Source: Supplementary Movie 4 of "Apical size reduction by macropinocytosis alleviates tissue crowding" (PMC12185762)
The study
The authors film the surface epithelium (epidermis) of developing Xenopus embryos to study how actin and the apical cell surface behave, and how the tissue responds to crowding and to compression from outside.

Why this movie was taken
It is part of the basic description of actin behaviour at the apical surface, and adds a marker for myosin, a motor that often drives movement of actin structures. A live, anaesthetised embryo with no drug treatment or compression stated is imaged by confocal microscopy. It expresses Lifeact (cyan), which labels filamentous actin, and the SF9 intrabody (red), which reports active myosin II; both are introduced by mRNA injection. Three panels show the same field: left, merge; middle, Lifeact alone in grey; right, myosin II alone in grey. The printed clock runs from 0.0 to 30.0 min. The legend gives a 2 min time step, but 13 frames over this clock suggest about 2.5 min. No scale bar is visible in the frames supplied.

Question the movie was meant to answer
Where are actin and active myosin II at the apical surface, and how do their distributions compare over time?

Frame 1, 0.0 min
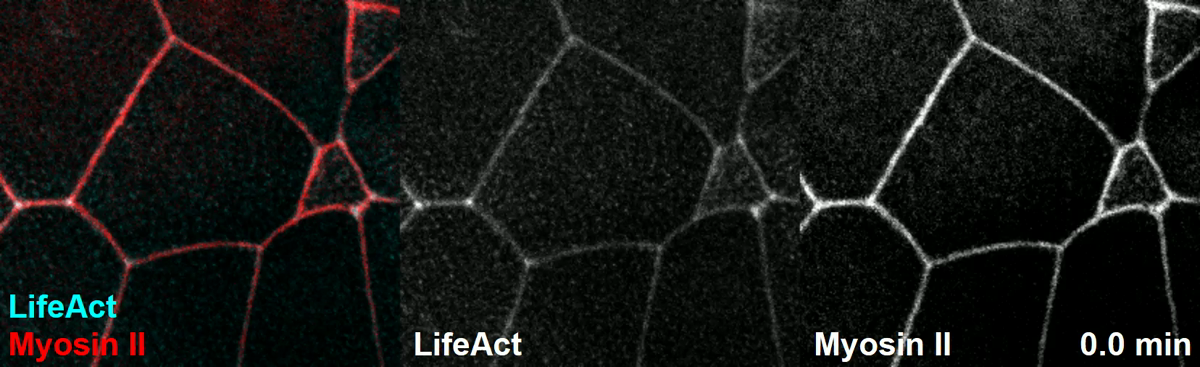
The Xenopus epidermis is a sheet of cells sealed by apical junctions. Each cell has two connected actin pools at its surface: a belt along its junctions and a thin medial cortex under the free apical membrane. Myosin II can pull on either. In the belt, it puts tension on cell borders; in the medial cortex of other epithelia, it often drives pulses that shrink the apex. The movie asks which pool holds active myosin and whether actin at the free surface moves together with it.

At the start, active myosin II is concentrated in the junctional belt: SF9 outlines every cell almost continuously, while the medial cortex gives only a weak, grainy haze. F-actin follows the same borders more faintly and is enriched at several vertices where three cells meet, with no distinct medial actin structure in the large central cell. These large cells are probably mucus-secreting goblet cells. The small, roughly triangular cell wedged between them has more apical Lifeact than most neighbours, so it may be an intercalating multiciliated cell or ionocyte, though no marker identifies it. The upper-left cell's stronger myosin haze and bright shared border could mean higher contractility, but uneven mRNA inheritance could also explain them.

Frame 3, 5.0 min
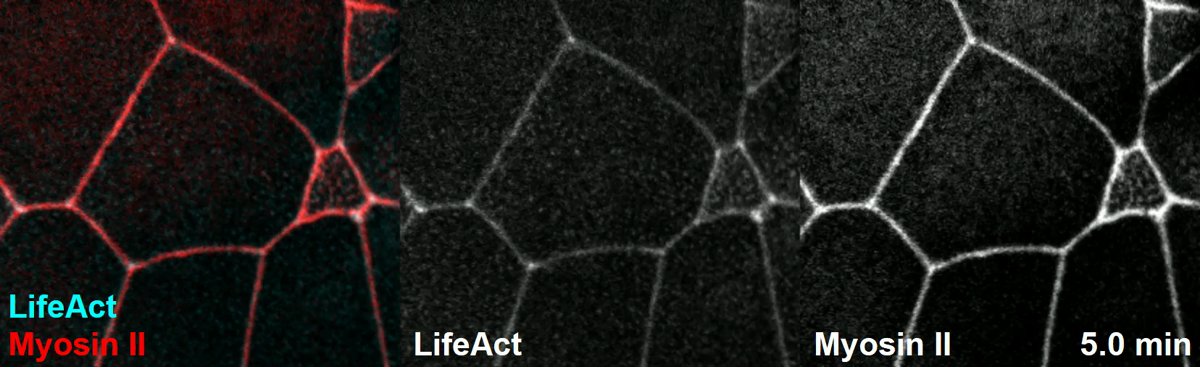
The junctional network holds its shape over these five minutes. Borders and vertices keep their arrangement, and neither the large central cell nor the small triangular cell shrinks its apex. Active myosin in the belt is therefore probably maintaining tension balanced between neighbours, rather than shortening particular junctions.

The medial cortex differs between cells. In the small triangular cell, SF9 now shows a grainy mesh across the apex, clearer than at the start and present from 2.5 min onward, along with Lifeact texture. This cell probably carries a denser actomyosin cortex than the goblet-like cells, which would suit a cell holding or expanding a small apex. The central cell gains only a diffuse myosin haze, with no focus or matching actin structure, while the cells below remain nearly empty medially.

The medial SF9 gain is shared by the triangular, central and upper-left cells alike, whereas the borders change unevenly and medial Lifeact in the large cells ends close to where it began. A sheet-wide rise in active medial myosin is possible, but accumulating probe or a small focal shift could produce it too, so it is not evidence of a contractile pulse in any one cell.

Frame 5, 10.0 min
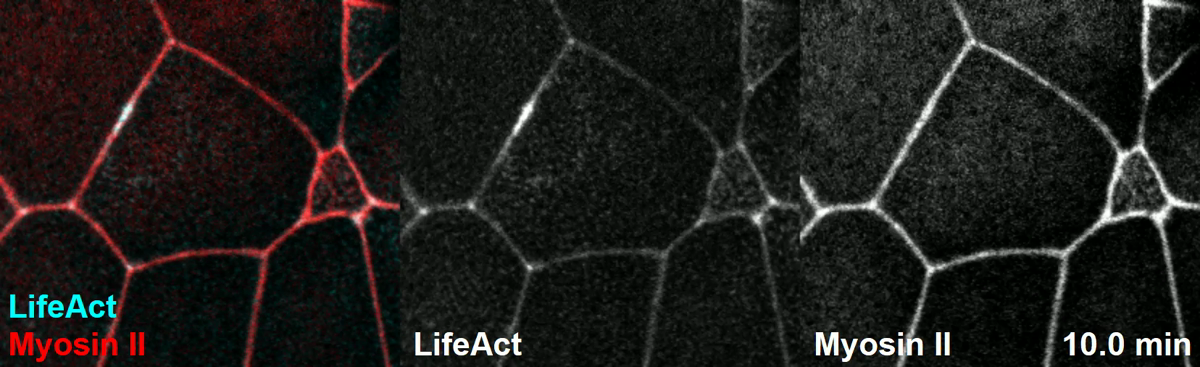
The cells have started a local burst of actin assembly at one junction. Between 7.5 and 10 min, F-actin builds up along the middle of the border between the central and upper-left cells, becoming brighter than even the brightest vertex, while the ends of that border stay dim. Such a confined rise suggests local signalling, probably through Rho-family GTPases, rather than a focal shift.

Active myosin does not rise to match. SF9 was already strong along this border and shows no comparable new peak, and the border neither shortens nor moves its vertices. Existing myosin could still contribute, but a sharp myosin burst is not visible at this sampling.

A faint, grainy Lifeact patch also appears in the central cell's medial cortex beside this border, without a distinct SF9 focus. The burst may therefore be the start of an actin wave into that cell. The alternative is a junctional repair flare: in other Xenopus epithelia, brief Rho flares drive local actin assembly at tight-junction leaks.

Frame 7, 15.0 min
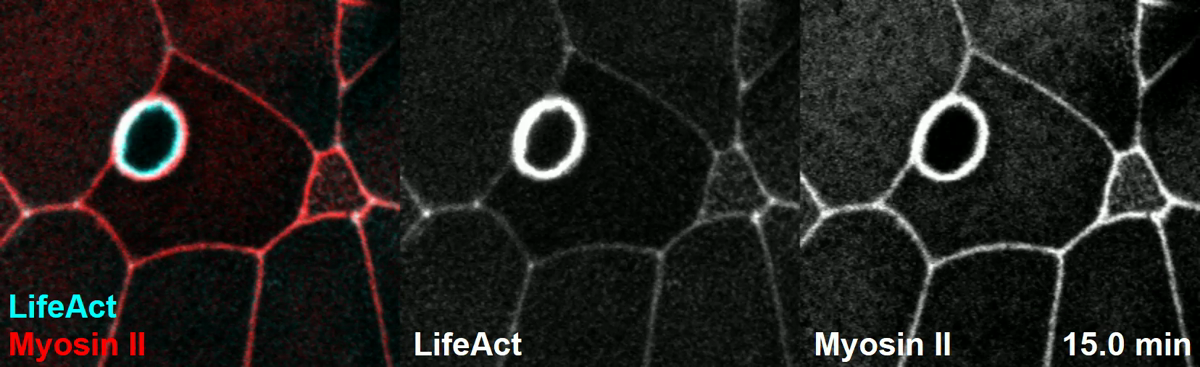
The central cell has turned the local burst into a closed actomyosin ring, which then contracts. By 12.5 min F-actin encloses a patch of apical surface, with one side along the upper-left cell's border and the rest a beaded arc across the medial cortex, where active myosin forms a patchier copy. By 15 min the ring encloses roughly a third less area and is thicker and much brighter in both markers. SF9 lies mainly along its outer edge and Lifeact along its inner edge.

The contraction takes the cell's outline with it. The central cell's apex loses about 12% of its area by 15 min, nearly all of it after 12.5 min, and the ends of the flanking border draw closer as that border bends toward the ring. Lifeact in the rest of its medial cortex falls by about half but holds steady in neighbours, so the ring probably draws on that cell's own actin, or captures the probe.

This is probably a macropinocytic cup closing: actin builds the rim and myosin helps draw it shut to internalise membrane. The dark interior would suit a cup floor below the focal plane. The ring's size and medial path make a junctional repair flare unlikely. Wound closure remains possible, because wounded Xenopus oocytes also form and contract an actomyosin ring (PMC9497110).

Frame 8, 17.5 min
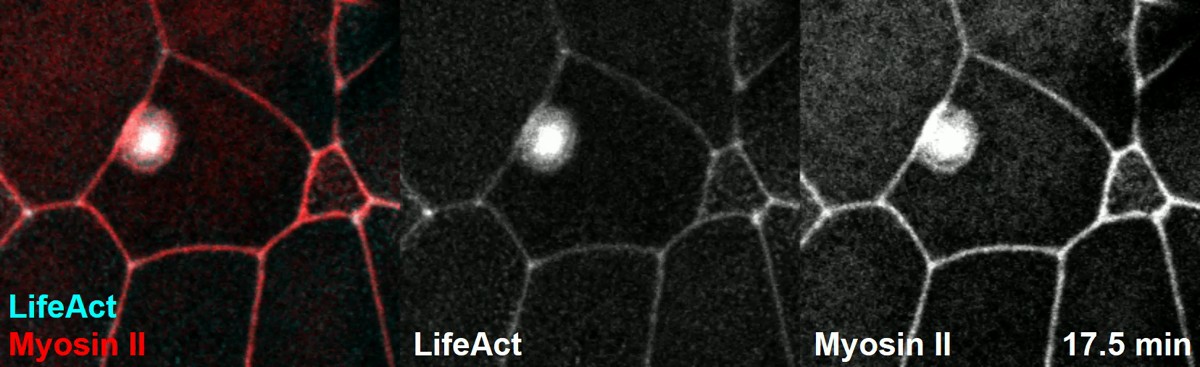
The central cell has pulled its actomyosin ring shut. Within one 2.5 min step the dark interior is gone, replaced by a disc of F-actin and active myosin that is densest at the centre, in a footprint smaller than the ring at 15 min. This fits a macropinocytic cup sealing at its mouth, although uptake itself cannot be seen without a membrane or fluid marker.

Lifeact is most intense in the compact core, while SF9 spreads further, into a fainter halo and along the adjoining border. Active myosin therefore still extends outside the densest actin, as it did in the ring. The halo is probably cortex left behind as the ring closed, or the wall of the cup just below the surface. Myosin is well placed to squeeze the rim, but co-localisation does not prove it drives closure.

The flanking border stays continuous but is still being drawn in: its two end vertices are now about 10% closer together than at 10 min, and it remains bowed toward the disc. The cell's border with the cells below keeps its length, so the deformation is strongest beside the closing structure. A healing wound would also close, so closure alone does not exclude repair.

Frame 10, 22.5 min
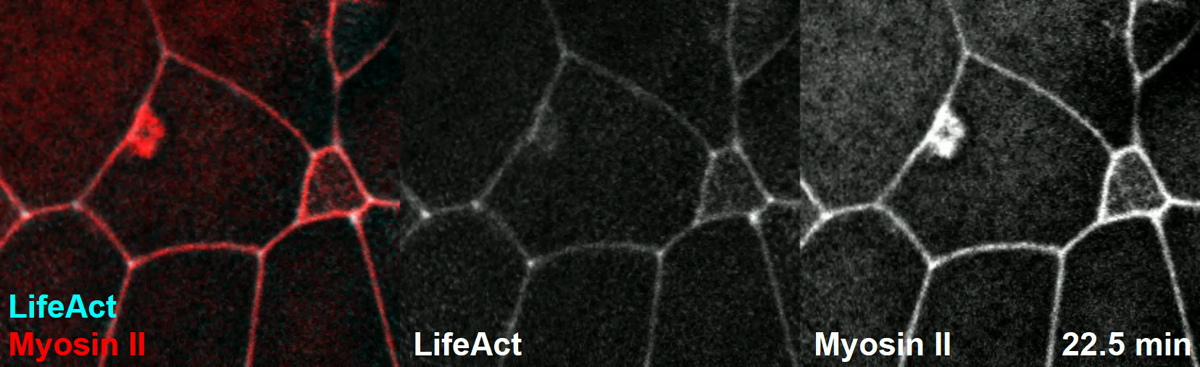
The central cell dismantles the closed structure in two steps, losing F-actin first and active myosin later. By 20 min the intense Lifeact core has collapsed to a faint smudge, while SF9 still fills a compact disc. By 22.5 min that disc has become smaller and patchy, with a small gap in its middle. Actin also rose first, at 10 min, so myosin trails it at both ends of the event.

Assembly has probably stopped and severing proteins such as cofilin are clearing the filaments, leaving myosin in a contracted remnant that disperses slowly. Lifeact competes with both cofilin and myosin for its site on actin (PMC7717565), so some actin in this myosin-rich remnant may remain unseen. Alternatively, the actin coat moved inward with a vesicle, out of the focal plane. General focal drift is unlikely, because the junctions stay sharp.

Lifeact in the rest of the medial cortex has recovered to about its earlier level, so the cell rebuilds that cortex as the core disappears. Its shape does not recover: the flanking border stays bowed and the apex stays about 14% smaller than at 10 min. Losing the dense actin core therefore does not release the deformation, which suggests a plastic change, apical membrane removed with the cup, or a pull kept up by the remaining myosin.

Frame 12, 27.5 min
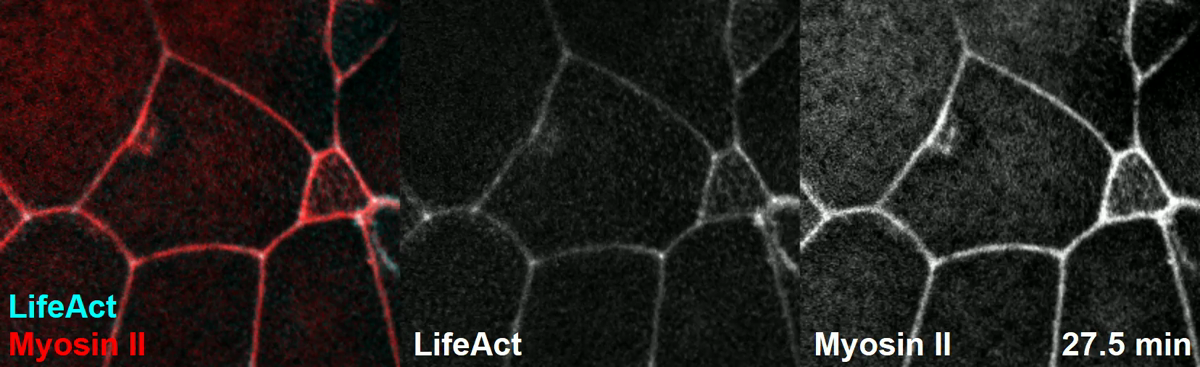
The sheet is finishing one cycle and starting another in a different cell. In the central cell, the contracted myosin remnant loosens into a sparse mesh by 25 min and is only a faint hook against the border by 27.5 min, with a faint Lifeact patch still beside it. Motor deactivation and disassembly probably clear it. The junction stays continuous but remains bowed inward, and the apex stays about 14% smaller than before the ring even with little myosin left, so the shape change probably no longer depends on the contracted remnant.

Between 25 and 27.5 min, the cell below and to the right of the small triangular cell assembles new F-actin. Lifeact thickens along its upper border and forms an arc across its medial cortex, starting near the vertices by the triangular cell. SF9 already marks this arc, at roughly half its strength on the nearby belt, so at this sampling the frame does not show which marker arrived first.

The arc resembles the first ring's early stage, so it is probably another macropinocytic cup, though the field edge hides whether it closes. A second event beside a junction, without visible damage, makes chance wounding less likely and suggests junction-adjacent cortex favours initiation.

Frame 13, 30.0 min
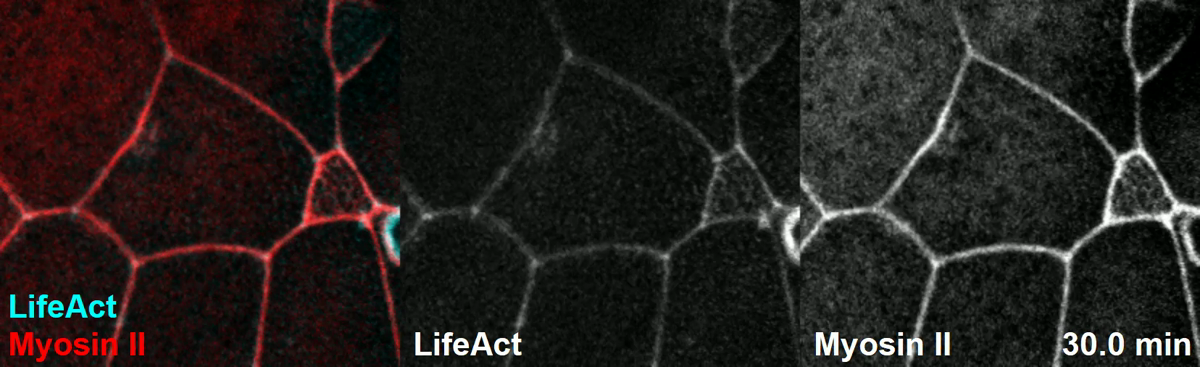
The cell below and to the right of the small triangular cell has strengthened both F-actin and active myosin II in its new arc and begun to draw it in. Lifeact has thickened into a bright, curved rim around a dark interior, and SF9, fainter there 2.5 min ago, now marks a distinct band. Myosin lies slightly to the outer side and actin to the inner side, repeating the first ring's order. The visible rim has pulled away from the junction toward the patch it encloses, and that junction leans after it, as expected if a macropinocytic cup is closing. Both markers rose together here, so this event does not test whether actin comes first. The field edge cuts off the rest, so a complete ring cannot be confirmed.

In the central cell, the myosin hook has almost gone, so the contracted remnant is nearly cleared. The border is smooth but still bowed inward and the apex has not regained its area. A faint, grainy Lifeact patch remains beside the border, perhaps cortex rebuilding after the event.

The belt and the triangular cell's mesh persist throughout, so the apical surface combines stable junctional actomyosin with transient rings in individual cells.

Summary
The epidermal cells combine a stable junctional actomyosin belt with transient actin rings at the apical surface. The belt carries active myosin II throughout and keeps its neighbour contacts. The central cell runs one full ring cycle. F-actin builds up along its border with the upper-left cell by 10 min, encloses a patch of apical cortex by 12.5 min, and becomes a smaller, thicker ring with strong myosin by 15 min. The ring closes to a dense disc by 17.5 min. F-actin is largely lost by 20 min, while active myosin persists in a shrinking remnant that has almost cleared by 30 min. The cycle leaves the cell smaller: its apex loses about 12% of its area by 15 min and is still about 14% below its 10 min size at 30 min. The flanking border shortens end to end by about 10%, regains part of that, and stays bowed inward. From 27.5 min a second cell, at the field edge, builds a similar arc with both markers, which strengthens and draws inward by 30 min. Macropinocytic cup closure is the likeliest explanation. No uptake marker is present here, but in Supplementary Movie 3 eight similar rings checked each left a spot of dextran where they closed.

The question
The movie answers this clearly for location and partly for timing and function. Active myosin II lies mainly in the junctional belt, where F-actin is fainter but enriched at vertices (0 min), and weakly in the medial cortex. Medial SF9 rises slowly in all the large cells over 30 min without a matching Lifeact rise, which could be more active myosin or accumulating probe. Both markers also join the transient rings. F-actin rises first in the complete event, without a matching myosin peak (10 min). The markers then overlap, with actin on the inner side or in the core and myosin extending further out (15 and 17.5 min). Actin leaves first, so myosin remains almost alone (22.5 min). The second event repeats the layering, but both markers are already present when its arc is first seen (27.5 and 30 min), so it does not confirm the order. With one complete event, coarse sampling and no perturbation, the movie cannot show that myosin drives closure.

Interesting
1. Myosin outlasts actin. Slow motor deactivation could leave this remnant, or Lifeact could miss filaments, since myosin and cofilin compete with it for actin (PMC7717565). The sequence is clear here but comes from one event, and slow SF9 release could mimic it. Tagged myosin light chain and a second actin probe, such as the utrophin domain, would test this.

2. Both events begin beside junctions. Junctional cortex may favour initiation through local Rho-family signalling or tension, but a junction is not required: in Supplementary Movie 2 a ring expands from a focus in the medial cortex. Mapping many start sites alongside active RhoA and Rac reporters would help, as would laser ablation to release border tension. A membrane marker and fluid dextran would separate cups from wound or junction repair.

3. The apical loss outlasts the ring. The cell does not spring back when F-actin goes, and its shape is still changed when myosin has nearly cleared, so a purely elastic pull is unlikely. Membrane removed with the cup, or remodelled junctions, could keep the apex small. The shrinkage is clear in this cell but comes from one event. Measuring apical area against internalised dextran in many cells, and filming for longer, would test it.

4. Medial Lifeact in the central cell falls by about half at 15 min and recovers by 20 min, while neighbours hold steady; the ring-forming cell in Supplementary Movie 2 does the same. The ring may draw on a limited actin pool, or only capture the probe. Labelled actin would distinguish these.

